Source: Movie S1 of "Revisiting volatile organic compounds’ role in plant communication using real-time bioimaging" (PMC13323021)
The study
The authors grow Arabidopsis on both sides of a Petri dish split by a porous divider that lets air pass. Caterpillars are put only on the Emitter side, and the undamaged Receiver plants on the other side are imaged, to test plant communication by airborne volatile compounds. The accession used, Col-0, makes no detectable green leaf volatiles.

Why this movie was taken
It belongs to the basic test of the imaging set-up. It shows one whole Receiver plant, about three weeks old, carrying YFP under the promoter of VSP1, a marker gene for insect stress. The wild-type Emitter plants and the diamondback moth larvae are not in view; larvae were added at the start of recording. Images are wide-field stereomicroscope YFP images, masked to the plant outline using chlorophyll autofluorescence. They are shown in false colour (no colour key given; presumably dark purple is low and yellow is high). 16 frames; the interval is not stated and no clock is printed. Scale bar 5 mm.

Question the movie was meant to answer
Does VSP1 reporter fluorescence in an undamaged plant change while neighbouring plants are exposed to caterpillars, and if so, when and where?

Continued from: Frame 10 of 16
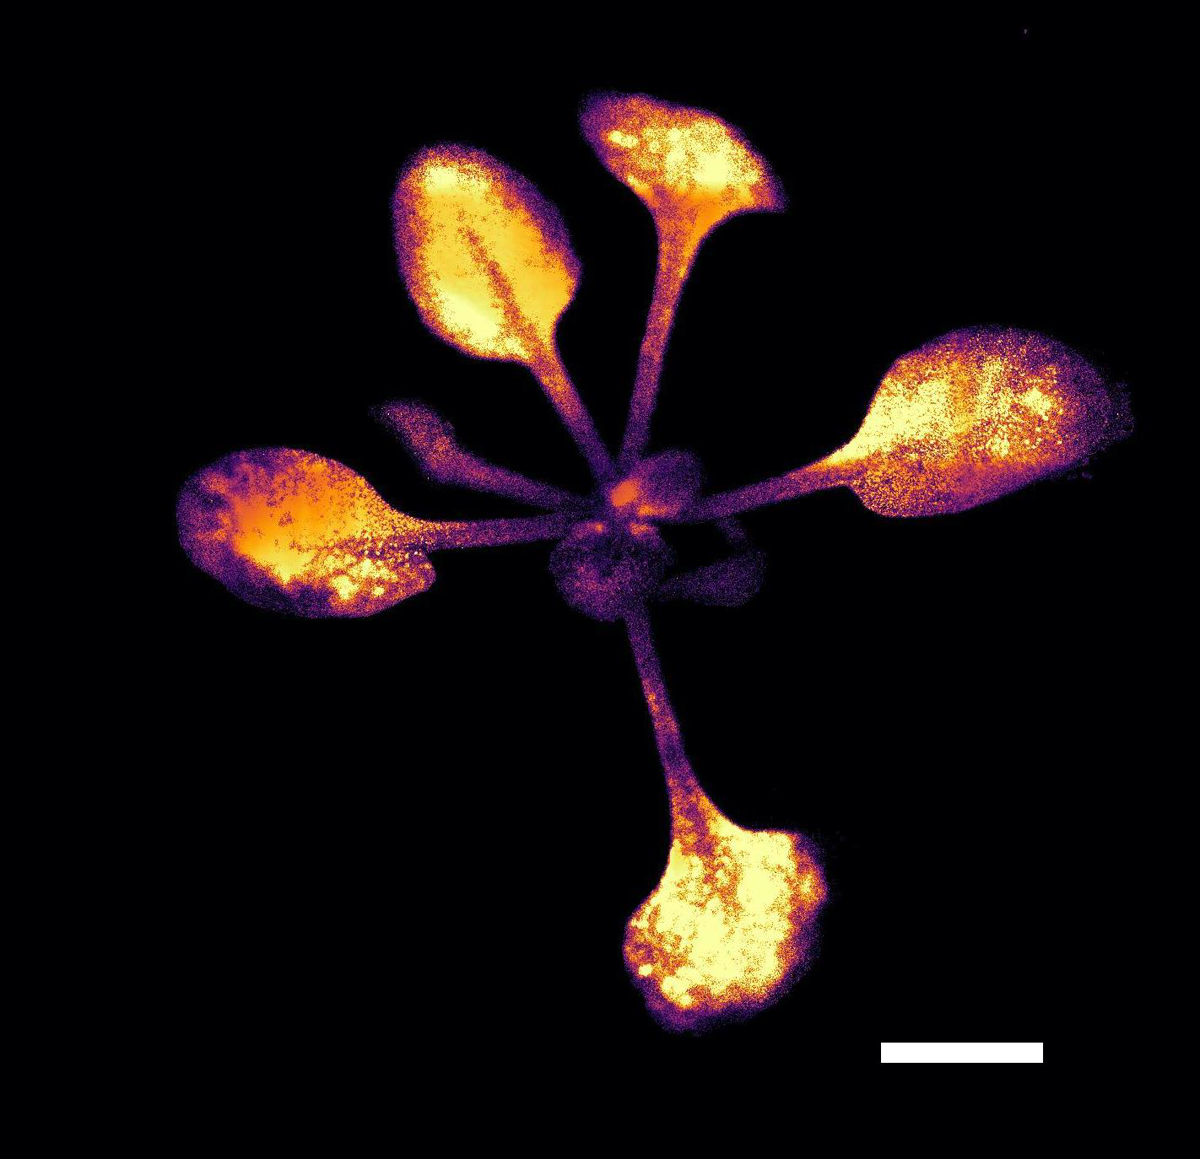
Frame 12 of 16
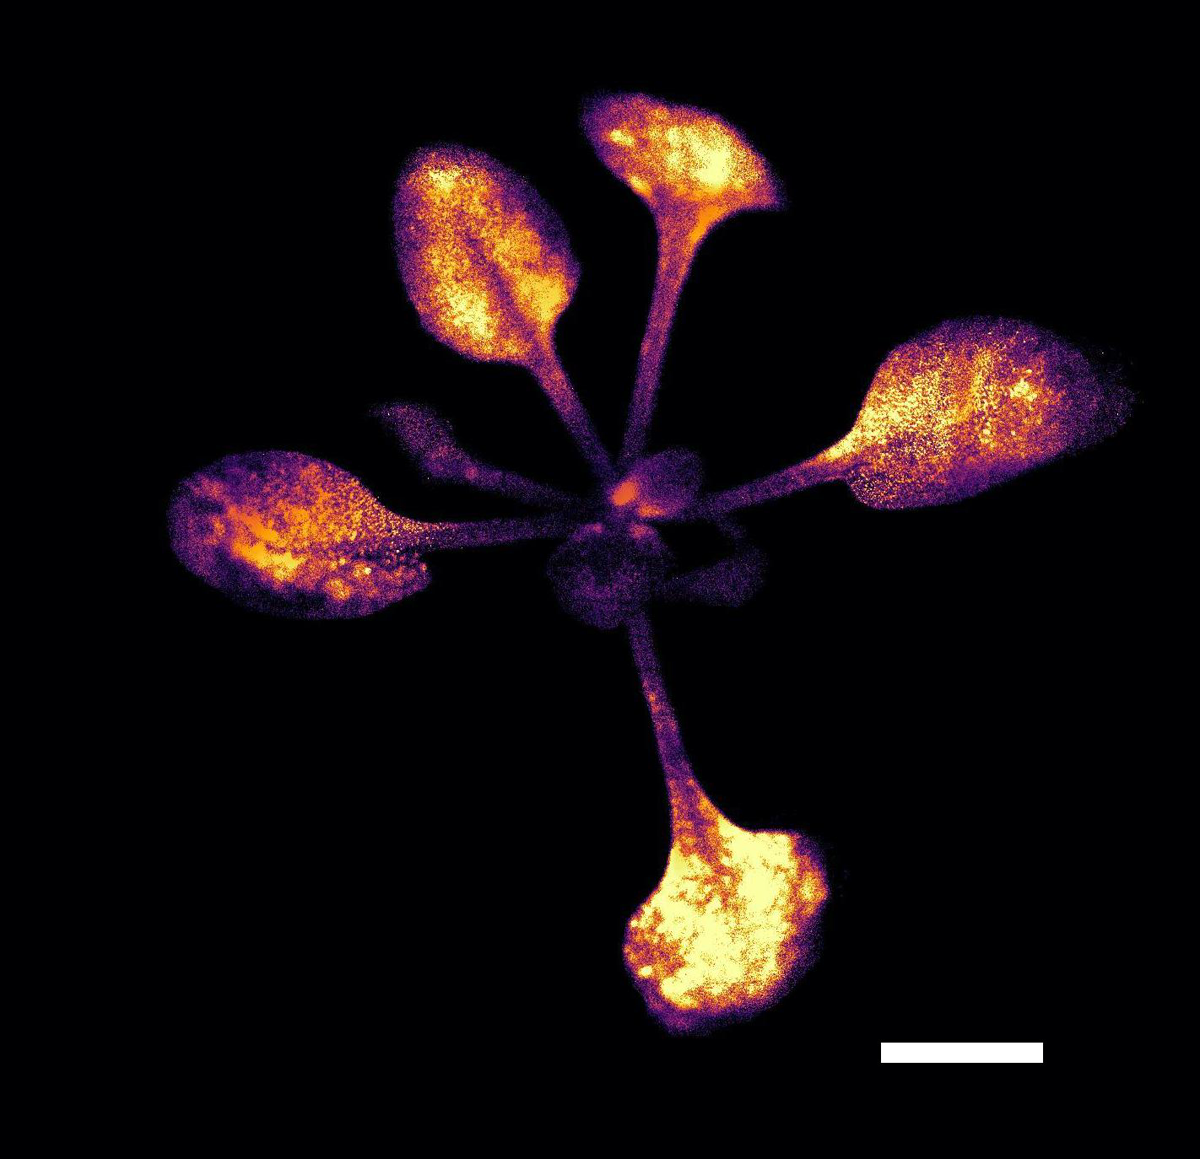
The decline of the VSP1 response is now clear in the mature leaves, though not in step. The upper-left leaf, which had held its signal, loses YFP across its blade without moving much. The left leaf's smooth bright field breaks into grainy patches and dims while the leaf swings back outward only about a quarter of a millimetre, so tilt cannot explain the loss. YFP is therefore turning over faster than new synthesis replaces it, so it is less persistent here than I assumed.

The right leaf thins too, and as its bright plateaus fade, fine speckles remain, probably small groups of cells that responded more strongly or are shutting down later. The top leaf fades more modestly. The bottom leaf stays bright and changes least, although saturation may hide a decline.

The young leaf over the bottom petiole is fading as well: its blade patch has nearly gone and its bases have dimmed. Because it was never saturated, its fall is the clearest evidence that the wave is ending. Petioles, the small left leaf and the probable cotyledon darken a little too, perhaps from lower background fluorescence, but the bright bases of the uppermost young leaf nearly hold, arguing against purely global dimming.

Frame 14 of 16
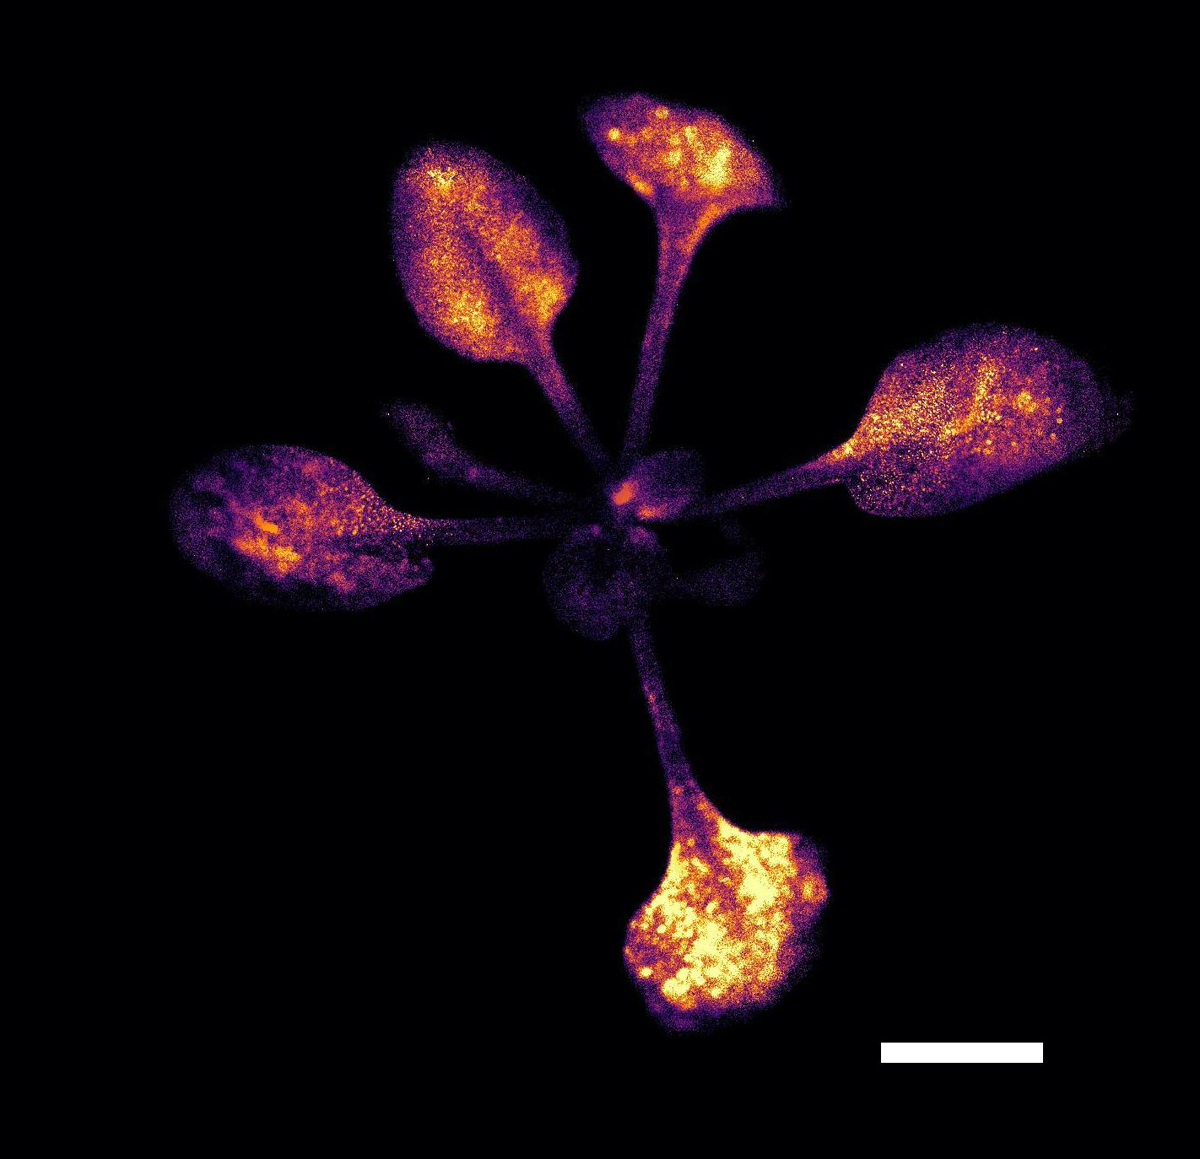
The Receiver's VSP1 response is now receding in all five mature leaves, so YFP loss exceeds new synthesis throughout the responding tissue. The bottom leaf's cells lose signal over two successive steps, and its bright field breaks into islands again without the leaf moving. Saturation probably hid the start of its decline. The upper-left leaf holds briefly, then fades across both half-blades, so shutdown remains staggered.

As the diffuse signal falls, small rounded foci stand out in the top leaf and fine speckles near the blade bases of the left and right leaves. These are probably single cells or small cell groups with the most YFP or the latest shutdown, some perhaps around trichome bases.

The young leaf over the bottom petiole has lost its blade patch and its bases dim further, whereas the uppermost young bases fall only slightly. Petioles, the small left leaf and the probable cotyledon also dim, so falling background or illumination contributes. The mature blades lose several times more than the cotyledon does, however, making that an unlikely sole cause. A fading airborne cue, jasmonate feedback and a daily rhythm remain indistinguishable here.

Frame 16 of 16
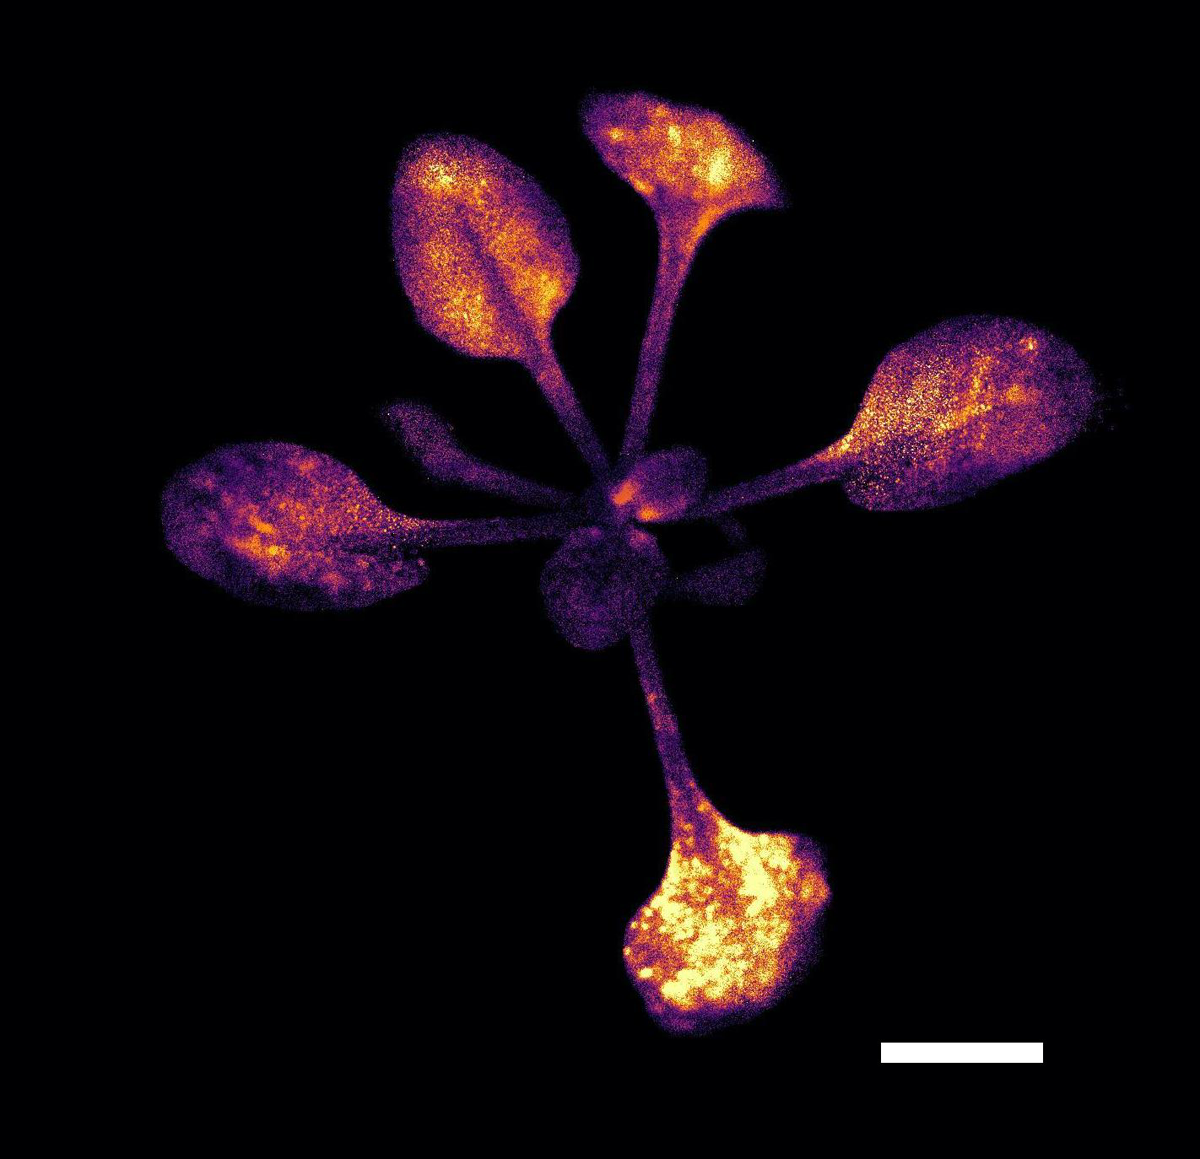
The Receiver's VSP1 response is levelling off rather than falling all the way to baseline. The upper-left and top leaves dim slightly and then regain some signal, while the bottom leaf keeps a bright, patchy field. Its cells have either retained more YFP or still make some. The left leaf's patches continue to soften; it swings outward only slightly, probably in daily leaf movement. In the right leaf a small new focus appears in the outer part of the blade, faint at first and then clear. One cell group is probably making reporter again while its neighbours fade.

The petioles, young leaves and probable cotyledon brighten faintly in the last step along with the mature blades. Because tissue that never responded rises too, this probably reflects background fluorescence or illumination rather than a second VSP1 induction. Part of the earlier dimming was probably background as well, although the much larger losses in mature blades still point to falling reporter.

Overall, mature blades induced VSP1 in a transient, staggered wave, which one young leaf joined weakly and which largely spared the small left leaf and the probable cotyledon. The timing fits an airborne cue, but without an undamaged-neighbour control the movie cannot establish its cause.

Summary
Each cell of this Receiver rosette carries YFP under the VSP1 promoter. In other work, jasmonoyl-isoleucine triggers JAZ repressor destruction, freeing MYC factors to activate VSP1. YFP lags the promoter, and its level reflects synthesis minus loss. Times are frame numbers because the interval is unstated.

At frame 1 the blades were near baseline, apart from marginal patches on the top and bottom leaves and moderate signal at the young leaf bases. By frame 3 several mature blades had risen steeply, and by frame 4 all five were induced. Scattered cell groups lit up and merged by frames 6 to 8, while margins and petioles lagged and the midrib of the upper-left leaf stayed darker. One young leaf responded more weakly, in a patch across its blade and at its base, from frame 3; the blade patch stopped rising after frame 4 and had largely faded by frame 12. Reporter declined in the mature leaves from about frame 10, out of step, so YFP loss came to exceed synthesis. By frame 16 most blades kept a patchy residue, and the bottom leaf stayed strong. Leaf movement, saturation, fixed imaging seams and plant-wide brightness changes (a dip at frame 9, a rise at frame 16) blur the peak and its aftermath.

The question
The movie partly answers it. VSP1 reporter clearly changes in the undamaged plant: it is low at frame 1, strongly raised in all five mature leaves at frame 4, broadly highest at frames 6 to 8, and clearly falling by frame 12, with a residue at frame 16. The response lies mainly in mature blades, strongest centrally. One young leaf joins weakly; the small left leaf shows only faint foci, and the tiny leaf beside the centre, probably a cotyledon, does not respond. Near-simultaneous onset in separate leaves, without spread from the initial patches, fits an airborne cue. Two further Receivers in the same study, exposed to diamondback moth or armyworm damage, also show a rise and partial fall while their probable cotyledons stay dim, so the pattern repeats. The cause remains unproven: no undamaged-neighbour control is shown in these movies, and handling or a daily rhythm could contribute, since jasmonate levels themselves peak at midday (PMC6724144). Without an interval, onset and peak cannot be given in hours.

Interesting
Response strength does not follow leaf age simply. One young leaf responds, modestly and briefly, while the small left leaf hardly does; it sits opposite the probable cotyledon on a long petiole and may be its partner or an early leaf. Competence may peak at intermediate leaf age. The differences are clear; their meaning is uncertain. Test by numbering leaves and applying methyl jasmonate uniformly.

The bottom leaf carries a patch beforehand and later keeps the most reporter, suggesting priming by earlier stress. Confidence is low, because the top leaf also had a patch but responded late. Test by lightly wounding one leaf days before exposure.

Bright islands and fine speckles persist as the diffuse signal fades, and one new focus appears in the right leaf at the end. They may be cells with higher jasmonate sensitivity or greater volatile uptake near stomata, the route suggested for green leaf volatiles (PMC10582025), or simply uneven reporter. The mosaic is clear; its cause is a guess. Test by confocal imaging with a jasmonate sensor and a constitutive reference fluorophore.

